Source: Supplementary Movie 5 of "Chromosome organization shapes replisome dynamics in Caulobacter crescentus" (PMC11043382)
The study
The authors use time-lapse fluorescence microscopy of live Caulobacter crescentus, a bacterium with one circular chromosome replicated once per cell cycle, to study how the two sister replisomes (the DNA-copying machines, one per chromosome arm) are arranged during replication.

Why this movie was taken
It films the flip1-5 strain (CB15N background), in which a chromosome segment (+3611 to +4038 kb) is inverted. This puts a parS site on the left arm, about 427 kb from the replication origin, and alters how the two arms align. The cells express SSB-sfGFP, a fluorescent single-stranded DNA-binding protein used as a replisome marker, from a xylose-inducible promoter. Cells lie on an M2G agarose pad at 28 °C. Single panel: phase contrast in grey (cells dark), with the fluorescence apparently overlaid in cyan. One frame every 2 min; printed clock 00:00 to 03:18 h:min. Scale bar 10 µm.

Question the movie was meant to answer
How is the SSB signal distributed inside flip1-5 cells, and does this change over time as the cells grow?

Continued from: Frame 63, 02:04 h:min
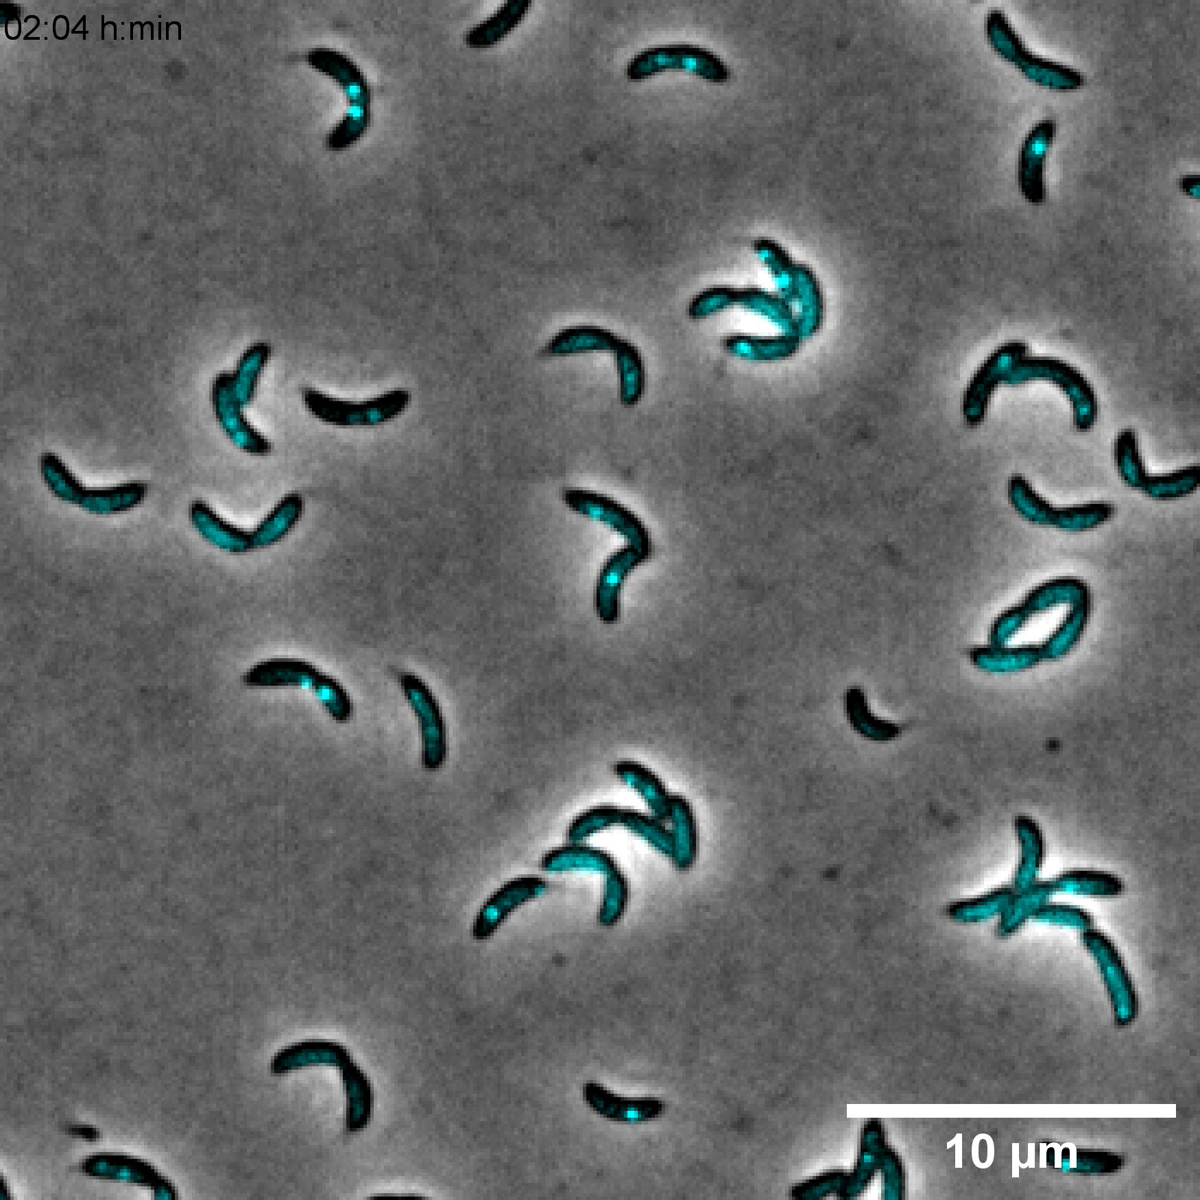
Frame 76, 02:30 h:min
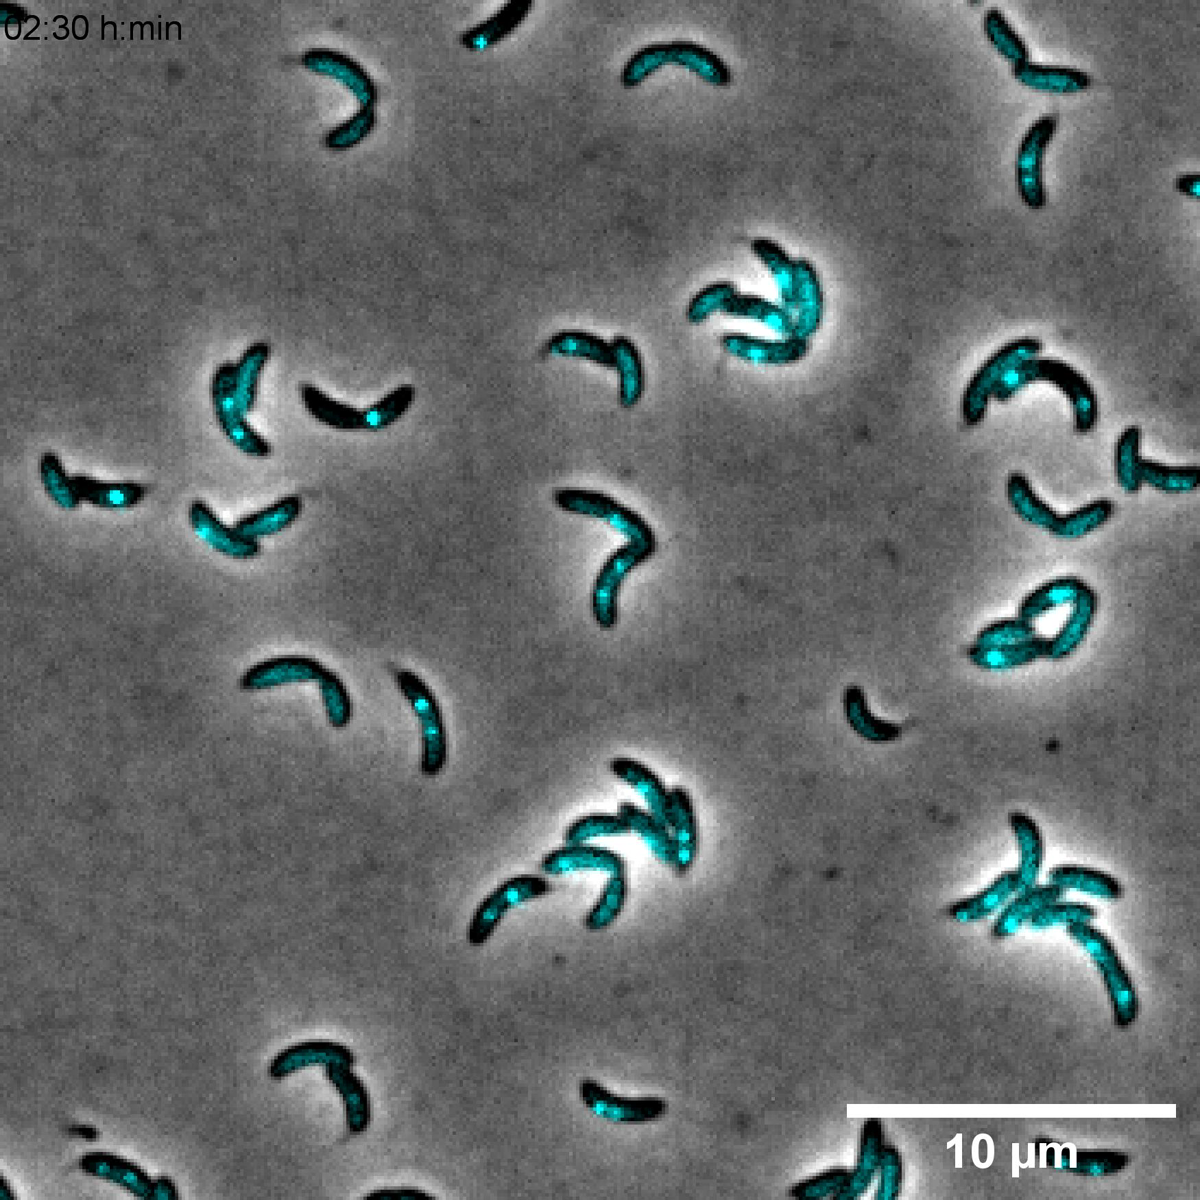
Many cells are now completing the cycle, and daughters are starting to copy their chromosomes again. Three long cells terminate in the same way: any separate SSB spots give way to one bright focus, which disperses within roughly 4 min. This supports the idea that sister replisomes that had been apart come together near the terminus. Two of these cells then sharpen their midcell bend, as constriction would.

In several divided or nearly divided cells, new foci form. In two pairs, SSB gathers in only one half, and that half appears to carry a thin polar extension, probably the stalk. This revives the reading that the stalked daughter reinitiates first while CtrA holds the swarmer back, although both halves of the arched cell hold foci.

In the end-to-end pair, the lower cell's focus stays single apart from brief splits, moving away from the pole where it formed, until about 02:12. From about 02:14 to 02:16 it becomes two spots roughly 1 µm apart that then persist, while its neighbour splits only briefly. Lasting separation thus begins about 35 min after this focus first appeared at 01:40, late enough for the left fork to have probably copied through the displaced parS. That would fit either segregation of parS pulling the left arm or forks running into misaligned arms.

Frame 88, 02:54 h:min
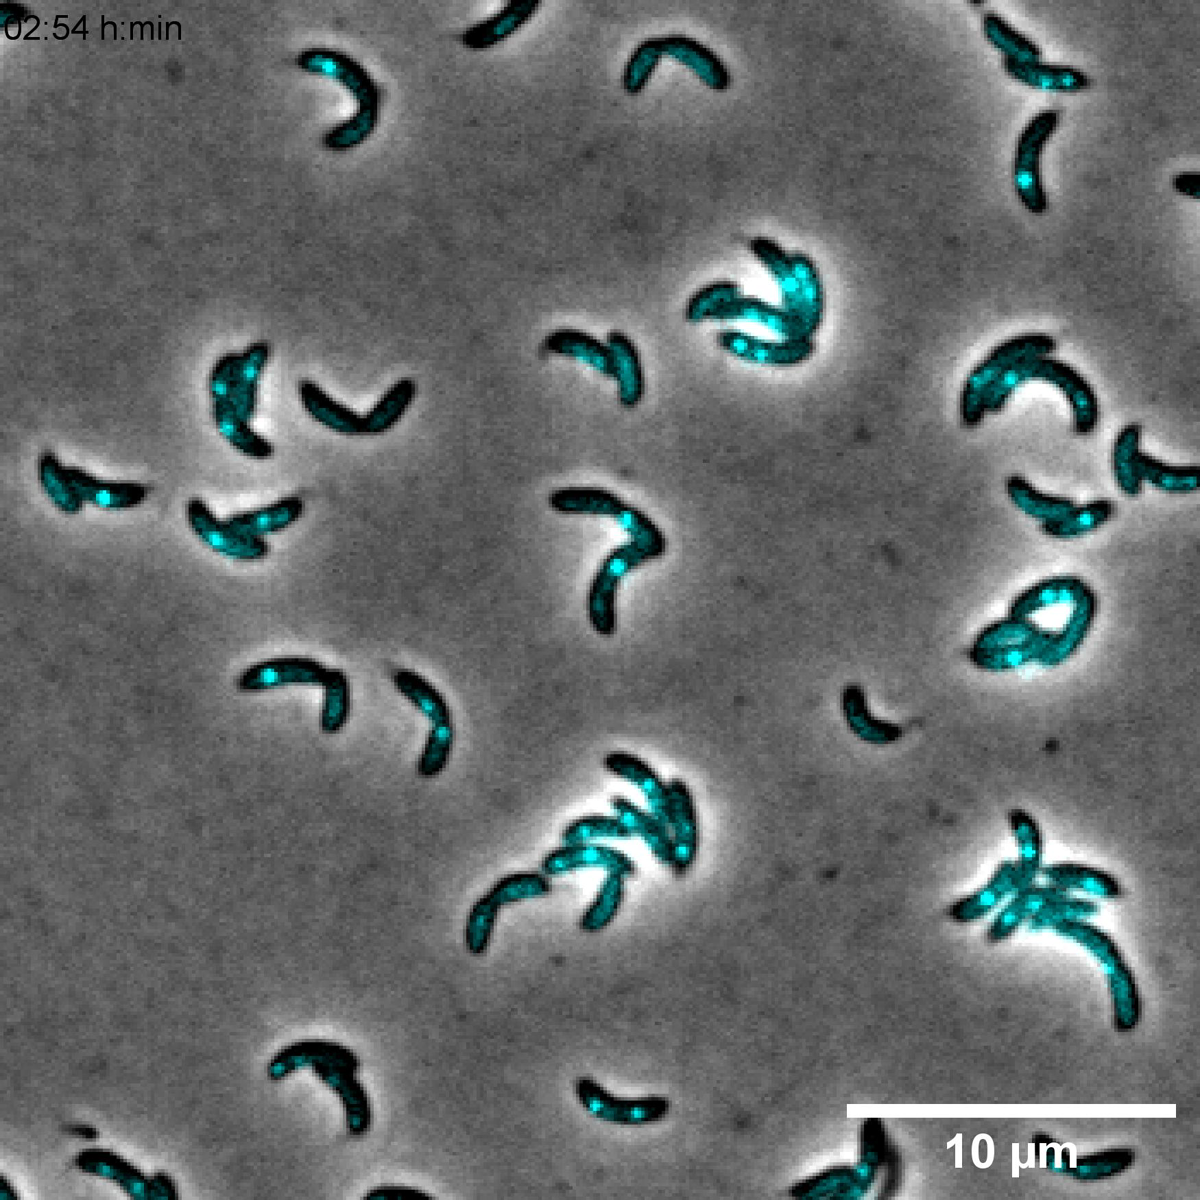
Daughters are now starting new rounds of replication, mostly one per pair, while slower cells finish the first round. In at least three constricting or divided cells that were diffuse at 02:30, SSB gathers in just one half between about 02:36 and 02:46 and stays there, too long for flicker. In one of these, that half bears a thin polar extension, which supports the reading that the stalked daughter reinitiates while CtrA probably still silences the swarmer's origin. One elongated pair keeps foci in both halves, so the rule is not absolute, or its swarmer half has already differentiated.

The V-shaped cell loses its bright midcell focus by about 02:32, then bends more sharply. Another cell shows two spots that touch at 02:40–02:42, part slightly, and give one bright focus by 02:48; it is diffuse by 02:52 and begins to kink, again as if forks meet before termination.

Sister replisomes also part in a short cell that began copying near 01:58: since about 02:40 its SSB has mostly formed two spots, and they are about 1.5 µm apart by 02:50. The nearly dark cell is changing too: weak diffuse SSB has appeared, a thin extension has grown from one pole, and the cell is longer. It is probably a slow cell elaborating a stalk, with no sign yet of replication.

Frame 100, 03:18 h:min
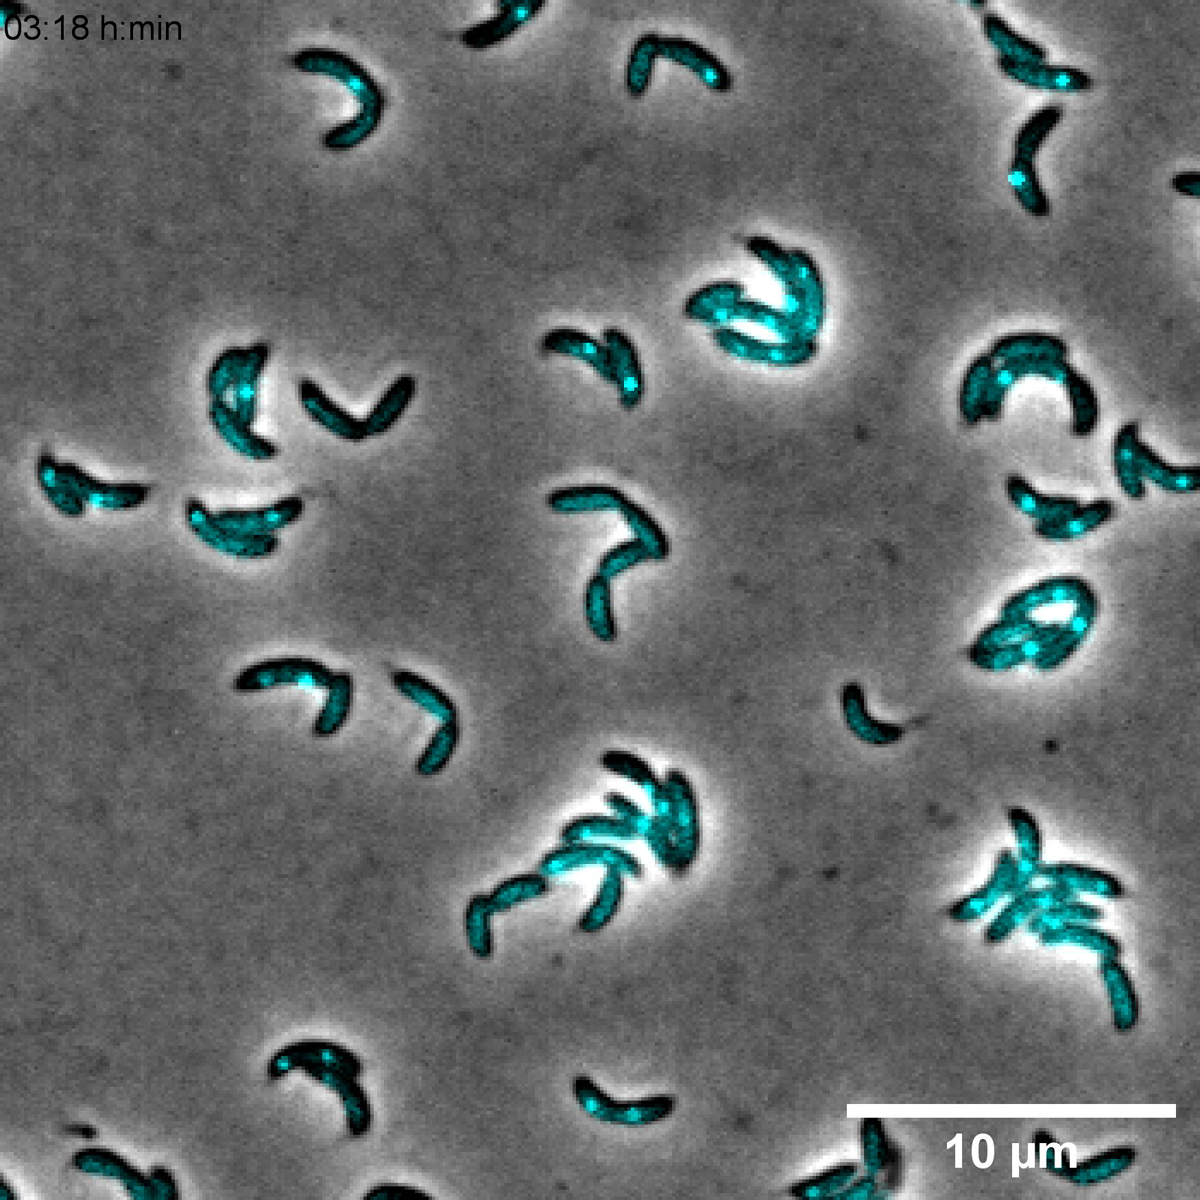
Slower cells are finishing their first round of replication, and the second daughter in some pairs is now starting its own. In the lower cell of the end-to-end pair, two SSB spots at 02:58 give way to one bright focus by 03:06. SSB is diffuse by 03:10, and the cell pinches sharply near midcell by 03:18. Its sister replisomes, long apart, have probably met near the terminus and disassembled before constriction. Its neighbour lost its focus earlier, by about 02:58. A nearby curved cell also loses its separate spots by 03:06, then bends at midcell.

In at least three divided or nearly divided pairs, both halves now hold foci. In the pair above the end-to-end cells, the second focus appears by about 02:58 and persists. One-sided reinitiation therefore looks like a delay, consistent with a swarmer daughter needing to clear CtrA first.

Across the movie, separation is common but variable and usually ends before termination. Its cause remains an inference, because neither parS nor arm identity is labelled. Arms aligned around the displaced parS, which would put the two forks out of register, explain it at least as well as pulling on parS.

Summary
Each Caulobacter cell copies one circular chromosome once per cycle with two replisomes, and SSB-sfGFP gathers wherever those forks expose single-stranded DNA. At 00:00 the population is mixed: some cells hold a focus, and others show only diffuse SSB. Cells enter replication one by one through about 02:00. During copying, one focus often becomes two, which drift apart, stay apart while one or the other dims, and then draw together; the widest gap is about 3 µm, in the long arched cell near 00:40. A few cells keep a single focus almost throughout. Most first rounds end between about 01:44 and 02:30, with the spots giving way to one bright focus and then diffuse SSB, as expected when forks meet at the terminus and SSB is released. Those cells then kink at midcell and many divide, probably through FtsZ constriction. Daughters start new rounds, a few from about 01:24–01:54 and many from 02:15, often in one half first. In cells followed from first focus to last, replication lasts about 100–118 min. The lower cell of the end-to-end pair is the quickest, at about 90 min: it gains a focus at 01:40, has two lasting spots by 02:16, one by 03:06 and none by 03:10.

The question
SSB in flip1-5 cells is diffuse, in one focus, or in two often well-separated foci, and it moves between these states as cells grow. In 21 cells followed through their first round, two spots more than 0.5 µm apart were resolved in about 28% of the frames with a focus, with a typical gap of 1 µm; single cells range from 2% to about 60%. One spot often dims for a frame or two, so this is probably an underestimate. In the study's companion movie of the same reporter in wild-type cells, the same measurement gives under 2%, and one focus travels from near a pole to midcell. The spots usually become one focus before dispersal (about 01:44–02:04, 02:10–02:30 and 03:06). Sister replisomes therefore probably separate for long stretches in flip1-5, then reunite before termination. The movie answers the descriptive question clearly, but its cause only partly. Hi-C of non-replicating flip1-5 cells shows arm alignment starting at the moved parS (PMC5583512), which would put forks equally far from the origin out of register. ParA pulling on the displaced parS could add to this. Neither parS nor arm identity is labelled here, so the movie cannot choose between them.

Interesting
First, daughters often restart replication at different times: at 02:30 several pairs hold a focus in one half, and by 03:18 some hold foci in both. CtrA clearance in the swarmer daughter could set this delay. I am moderately sure, because some pairs start nearly together and only a few stalks are resolved, though in those the stalked half starts first. Labelling CtrA and a stalk-pole marker would test it.

Second, the bright focus before dispersal may be simply two forks overlapping, or extra single-stranded DNA as they converge. I am fairly sure of the sequence and unsure of the cause. Integrated focus intensity, alongside DnaN and terminus labels, would distinguish them.

Third, the nearly dark cell is not arrested: it lengthens from about 1.9 to 2.5 µm, grows a thin polar extension from roughly 01:44, and shows weak diffuse SSB after about 02:00, without a clear focus. It may be a slow young swarmer growing a stalk before it replicates. Its late signal is not telling by itself, because diffuse SSB rises in most cells after about 02:00. I am only moderately sure; longer imaging with an origin label and a constitutive reporter would separate slow growth from late xylose induction.

